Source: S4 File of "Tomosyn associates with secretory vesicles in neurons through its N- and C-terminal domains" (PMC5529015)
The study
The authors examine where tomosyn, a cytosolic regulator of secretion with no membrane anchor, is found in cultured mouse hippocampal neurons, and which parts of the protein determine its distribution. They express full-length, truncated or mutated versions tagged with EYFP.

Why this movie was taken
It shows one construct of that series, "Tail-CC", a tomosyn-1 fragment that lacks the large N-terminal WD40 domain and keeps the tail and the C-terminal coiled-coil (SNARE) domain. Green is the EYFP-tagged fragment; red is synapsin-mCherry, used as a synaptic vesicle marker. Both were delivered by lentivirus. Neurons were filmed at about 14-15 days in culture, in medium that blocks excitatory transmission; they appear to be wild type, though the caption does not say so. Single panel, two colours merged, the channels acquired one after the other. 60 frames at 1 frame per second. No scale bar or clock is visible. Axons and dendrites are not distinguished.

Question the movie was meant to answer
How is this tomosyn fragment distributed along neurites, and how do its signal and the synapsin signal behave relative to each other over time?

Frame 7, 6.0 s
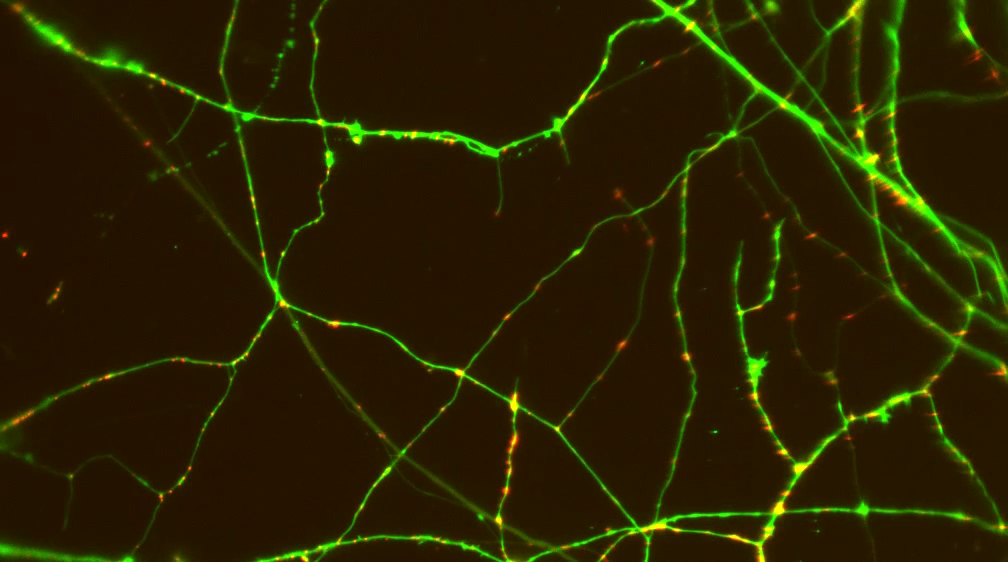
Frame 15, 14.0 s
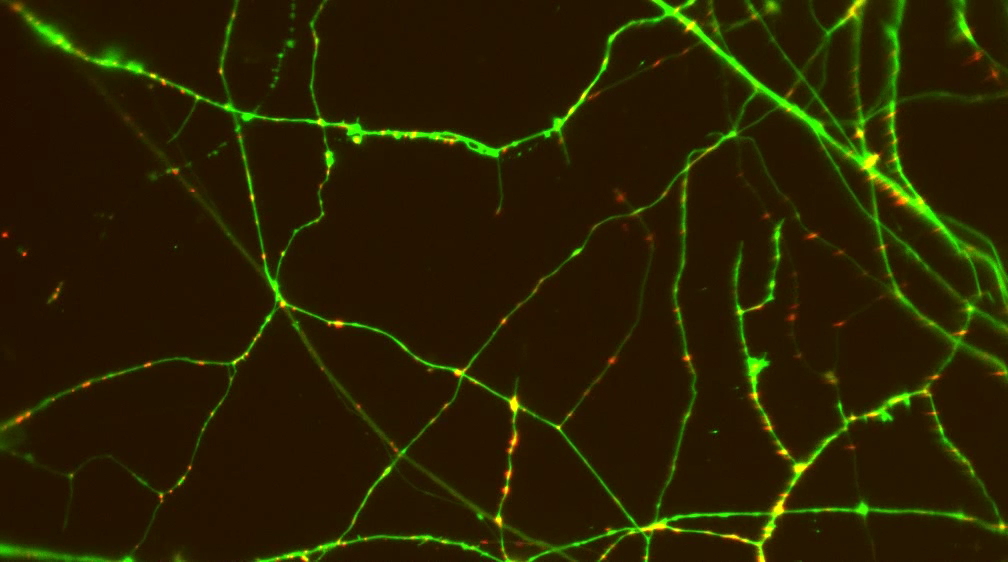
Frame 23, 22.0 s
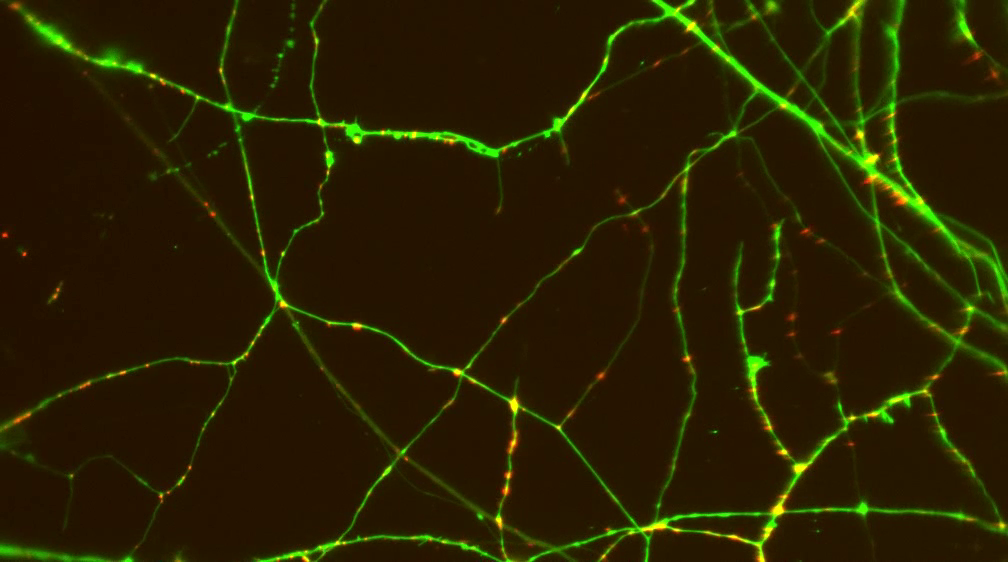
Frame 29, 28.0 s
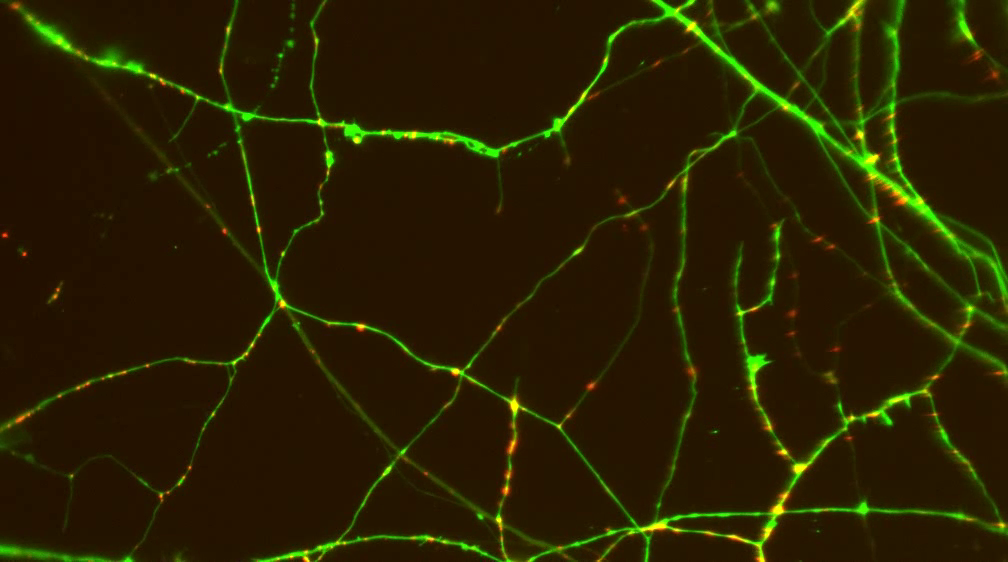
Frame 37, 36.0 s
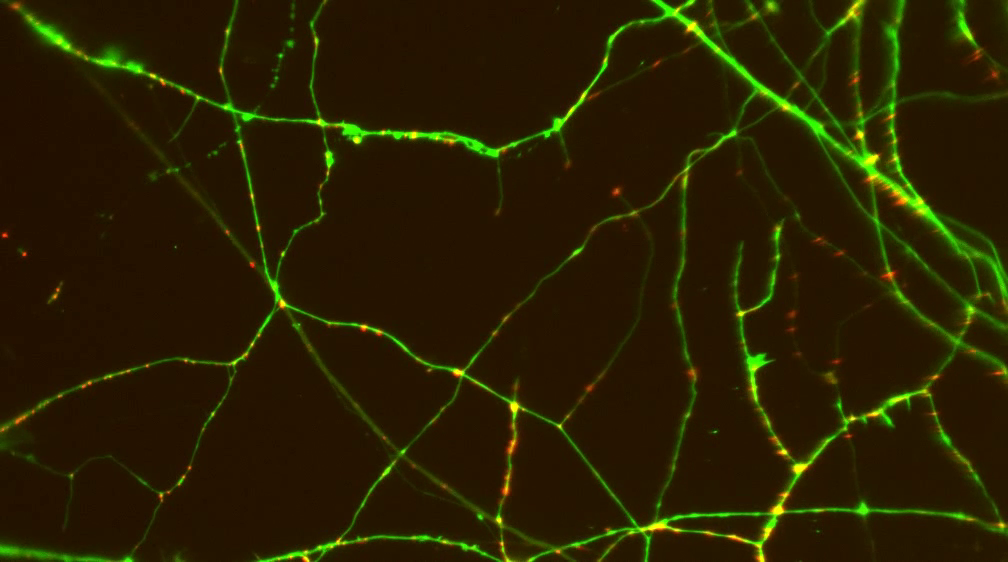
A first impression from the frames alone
A synapsin packet creeps back along its process, joins an end cluster that becomes compact and bright, and the cluster divides again. Seen: the packet sits at the bend of the process at 5-11 s, having been nearer the end cluster at 0 s. It then moves back in small steps and cannot be told apart from the end cluster by about 45 s. The cluster, weak and diffuse before about 30 s, is compact and bright from about 45 to 57 s and shows two parts at 59 s. Brightening runs against the general bleaching. Inference: this looks like one full cycle of loss, return, merging and release at a single site, with vesicles condensing on arrival. The notes do not describe it. Refocusing of the cluster is the main alternative.

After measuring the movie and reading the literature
Moving synapsin packet merges with tip cluster
At one neurite tip (1 of 1 followed), a moving speck of synapsin joins a cluster, which brightens by roughly the speck's own brightness and separates into two about 13 seconds later; the source paper already mentions such merging and splitting.

What came out against the strict reading comes first. If the site simply exchanged one packet, total synapsin signal in the last stretch of the process should stay level. It does not: tip plus distal path gives 13,167 at frames 1-6, 11,859 at 18-30 and 15,846 at 49-56. Fainter packets arriving, a focus gain or display non-linearity may contribute; their shares cannot be separated from compressed 8-bit display data.

At the merge itself the account is better. The packet turns at frame 11, comes back with pauses, and reaches the tip cluster at frames 45-46. Just before, cluster and packet sum to about 11,300-12,300; just after, one spot holds 13,200-14,900. A fixed disc containing both rises by only 8-9%. So most of the jump is addition, to within about 10-25%. Eleven steadier local spots have a median ratio of 1.00 between frames 18-30 and 49-56, though one rises to 1.67. Refocusing alone is unlikely; a small part is possible.

Parts of the first reading are wrong. The cluster was bright at the start; its dim phase was a move about 10 px from the tip at frames 10-33, ended by a return at frames 34-36. The merged spot is not tighter, so condensation is not supported. The packet was already apart at frame 1, so loss from the cluster is not seen. Thus 1 of 1 site shows return, merging and division, and 0 of 1 shows the initial loss. At frame 60 the departing body (7,711) is larger than the packet that arrived and resembles the old cluster. Overlap without mixing fits as well as exchange.

The process visibly ends at this site. That it is an axon, that synapsin marks vesicles here, and the mechanism are inferred or untested. Green at the tip follows red, with bleed-through not excluded.

Merging is not special to this movie: 3 of 4 others contain a case convincing by eye, and automated counts exceed random pairing in 5 of 5 (26/171 in this movie), though many candidates fail on viewing. The tip cycle was not sought elsewhere.

The authors already state that structures split 'or vice versa', and their Tail-CC kymograph shows a punctum joining a fixed one. Other hippocampal studies describe the same behaviour. What is left is a rough intensity account of a single event.

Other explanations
1. Refocusing as the sole cause (about 5%). Against: the spot jumps in one or two frames exactly as the packet arrives; it does not narrow; 11 steadier local spots have a median ratio of 1.00. For: the 34% rise in the segment total, and a green sharpness index that drifts up by about 15-20%, mostly after frame 50. A partial contribution to the slower rise is not excluded.

2. Condensation on arrival (about 5%). Against: addition explains most of the jump and the width does not fall. For: merged flux exceeds the fitted sum by roughly 10-25%, which clipping-masked fits, background and gamma could also give.

3. Overlap without mixing (about 40-50% as the physical meaning of 'merge'). For: the parts at frame 60 (5,091 and 7,711) resemble the packet and the old cluster, and the larger one leaves, as the cluster did at frames 10-33. No test at this resolution separates it from mixing.

4. Splicing, drift or bleaching (under 2%). Against: checks.

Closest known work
Nearest: PMC5529015 (opened in part): merging and splitting puncta in the same movie series, with a Tail-CC example in Fig 8B. Left as new: a rough intensity account of one tip event.

PMC7578807 (passages read): hippocampal puncta moved intermittently, 'merged together or split'; SV clusters follow an unbiased random walk. Different markers; no tip cycle in passages read.

PMC2908741 (passages read): vesicle packets with 'both merging and shedding events' and entry into stable terminals. Different probes.

PMC3512030 (passages read): packets appear and disappear repeatedly at the same sites in GABAergic axons; boutons split. Slower sampling.

PMC3103415 (passages read): synaptic vesicle protein transport vesicles repeatedly share pause sites.

PMC10593750 (abstract opening only): synapsin condensates; does not test this event.

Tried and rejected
- Tip box sums with a median background jittered from compression; replaced by fits and ring sums.
- The first merge detector found 0 of 24 additive events in the main movie, missing the known one. The revised one finds it (frame 45, ratio 1.07), but the other 4 of 5 pairs near the site give ratios of -0.07 to 0.24.
- Strict conservation over the whole minute: fails. The path window includes residue of the crossing neurite's edge and jitters, so the size of the drift is approximate.
- The weak static dot beside the site is not a reliable focus standard: the crossing neurite disturbs its fits.
- Tail-CC absent from the tip: not supported. Tip green follows tip red (r = 0.98); bleed-through not excluded.
- Correction to my first report: eight literature searches were run, not seven; none returned this tip cycle.

